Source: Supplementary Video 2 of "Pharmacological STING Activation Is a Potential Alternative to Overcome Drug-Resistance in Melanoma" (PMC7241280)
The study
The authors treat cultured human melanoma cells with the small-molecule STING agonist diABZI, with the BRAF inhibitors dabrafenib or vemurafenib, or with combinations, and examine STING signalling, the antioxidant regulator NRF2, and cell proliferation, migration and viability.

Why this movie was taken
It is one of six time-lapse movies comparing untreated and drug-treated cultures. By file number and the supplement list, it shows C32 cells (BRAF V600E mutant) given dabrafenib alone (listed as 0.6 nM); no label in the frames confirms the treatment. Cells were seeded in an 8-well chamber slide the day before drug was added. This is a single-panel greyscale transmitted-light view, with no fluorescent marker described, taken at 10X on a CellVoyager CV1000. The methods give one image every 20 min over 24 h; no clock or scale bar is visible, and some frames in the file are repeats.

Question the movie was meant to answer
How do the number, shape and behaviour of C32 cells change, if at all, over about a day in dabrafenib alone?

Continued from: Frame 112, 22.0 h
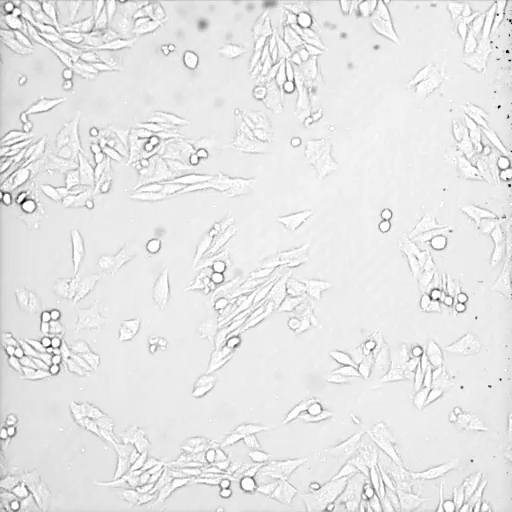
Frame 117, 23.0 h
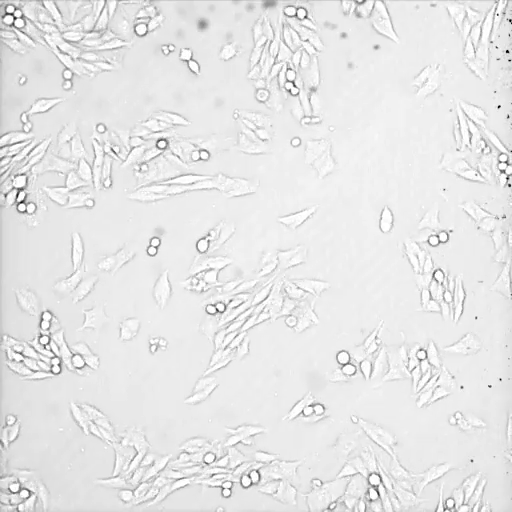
C32 cells are still completing and entering mitosis at 23.0 h, with at least eight new cleavages, so nearly a day of dabrafenib at this dose has not emptied the dividing pool. The lone sphere left of the central group splits between 22.4 and 22.6 h, confirming its rounding as mitosis. Spheres in the top central cluster, the right-hand group and the small pair in the lower right also cleave by 22.6 h.

The isolated upper-left cell is a doublet by 22.4 h and two pointed, end-to-end cells by 23.0 h, so adhesion and polarity begin to recover within about 40 min even without neighbours. The pair right of the centre instead becomes one faintly waisted lens, probably two closely apposed sisters.

Two adjacent lower-right spindles round up close together but not at once: the upper is a sphere by 22.6 h, when the lower is still a thick lens that becomes nearly round by 23.0 h. Both are probably entering mitosis; sister cells or a shared local cue could explain the close timing. Small refractile bodies beside re-spreading cells in the central group may be blebs or fragments, but I see no general rise in death.

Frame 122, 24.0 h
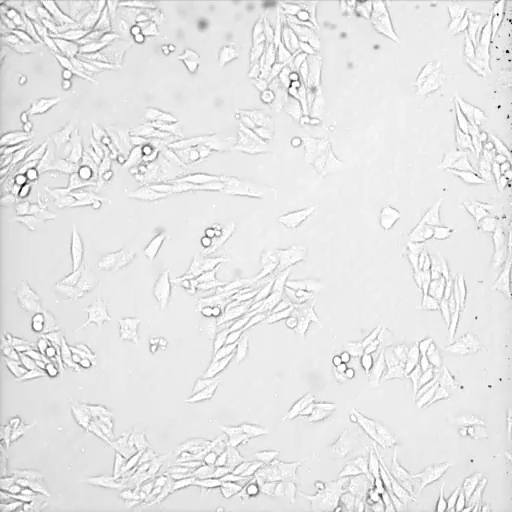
C32 cells end the day still dividing, with at least five new cleavages. The two lower-right cells that rounded close together both split between 23.2 and 23.4 h, giving four spheres. This confirms their entry into mitosis, though whether they are sisters is a guess. Cells in the lower-left and left-hand groups, at the top edge and at the tip of the central group also cleave, the last by 24.0 h. Entry continues: a flat cell in the left-hand group is a large sphere by 23.8 h.

Daughters still regain adhesion. The lone doublet left of the central group becomes an oval by 23.8 h and a pointed wedge by 24.0 h, about 1.4 h after cleavage, and the top-left spheres flatten. The refractile bodies in the central group largely disappear as cells spread, fitting transient blebs better than death.

Over 24 h, this listed dose brought no visible mitotic arrest or rise in death. The untreated culture also ends the day with compact and elongated groups and about as many rounded cells, so no drug effect on shape or mitotic activity stands out. Modest slowing cannot be excluded from one field each, and how far ERK was inhibited needs ERK measurements.

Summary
C32 melanoma cells carry BRAF V600E, which in melanoma generally drives MEK-ERK signalling and cell-cycle entry. Over the first two hours, many spindle-shaped cells flattened and packed together, and by 11.1 h many groups were compact islands. Adhesion, protrusion and cell-cell contact probably drove this. Divisions were few until about 9 h, then became frequent from about 10 to 11 h and continued to 24.0 h. Dividing cells lost their spread shape, rounded into spheres and usually cleaved within about an hour, implying working spindles, checkpoint release and contractile rings. Daughters regained adhesion more slowly: in 12 of 15 traceable pairs both had re-spread about 1 to 2 h after cleavage, and the other three took nearly 3 h or slightly more. From about 15 h the islands loosened into elongated, often aligned cells, clearest in the central group at 24.0 h. The groups were visibly more populated by then, while lone cells moved little. Death stayed sporadic; one clump of refractile bodies left of the central group persisted throughout, probably debris of dead cells. ERK activity was never visible.

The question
In dabrafenib alone, cell number rises, as the fuller groups at 19.4 and 24.0 h show against 0.0 h, though cells were not counted. Shape changes from spindles at 0.0 h to broader cells in compact islands at 11.1 h and elongated, aligned cells by 19.4 and 24.0 h. Cells keep dividing, and there is no visible mitotic arrest, wave of death or large-scale migration. The untreated movie shows much the same course: clusters smooth into islands, rounded cells become frequent from about 10 h, and elongated groups follow. Detected rounded cells average 23 and 28 per image here at 12 to 15 and 15 to 18 h, against 26 and 23 untreated, and 16.5 in both after 21 h. In the vemurafenib movie, by contrast, rounded cells accumulate steadily to over 100 and few spread cells remain. So no dabrafenib effect stands out at this dose. That fits the listed 0.6 nM, below the 3 nM that halved ERK phosphorylation in BRAF V600E cells elsewhere (PMC3701070). A complete, lasting G1 block is unlikely, assuming ordinary cycle timing; modest slowing cannot be excluded from one field per condition, without a confirmed dose or ERK measurements.

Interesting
First, flattening and few divisions precede elongation and frequent mitosis. Because untreated cells do the same on a similar schedule, recovery from handling with partial synchrony is a better explanation than ERK suppression followed by rebound. The shared sequence is clear; its cause is a guess. FUCCI imaging with and without a medium change, plus an ERK biosensor, would test it.

Second, neighbouring cells sometimes rounded and divided together, as above the lower cluster (16.9 to 17.9 h) and at the lower right (22.6 to 23.4 h). The first two had been separate cells since the start, one a lone spindle, so they were not daughters of any division seen here. Their contact just before both let go suggests a mechanical cue, but chance is likely when so many cells divide. Comparing randomly paired touching and non-touching neighbours would test it.

Third, some doublets re-spread under one outline, and oversized cells cleaved into two large cells (14.3 and 21.6 h). Several merged outlines later showed a border between sisters. The lone cell right of the centre did not: its two spheres, always in contact, fused into an oval at 17.3 h and stayed one cell to 24.0 h, making it the best candidate for furrow regression and a binucleate cell. Very large spheres also occur untreated, so the drug need not cause them. Confidence is low without nuclei; histone and membrane reporters, plus DNA-content measurement, would resolve both.

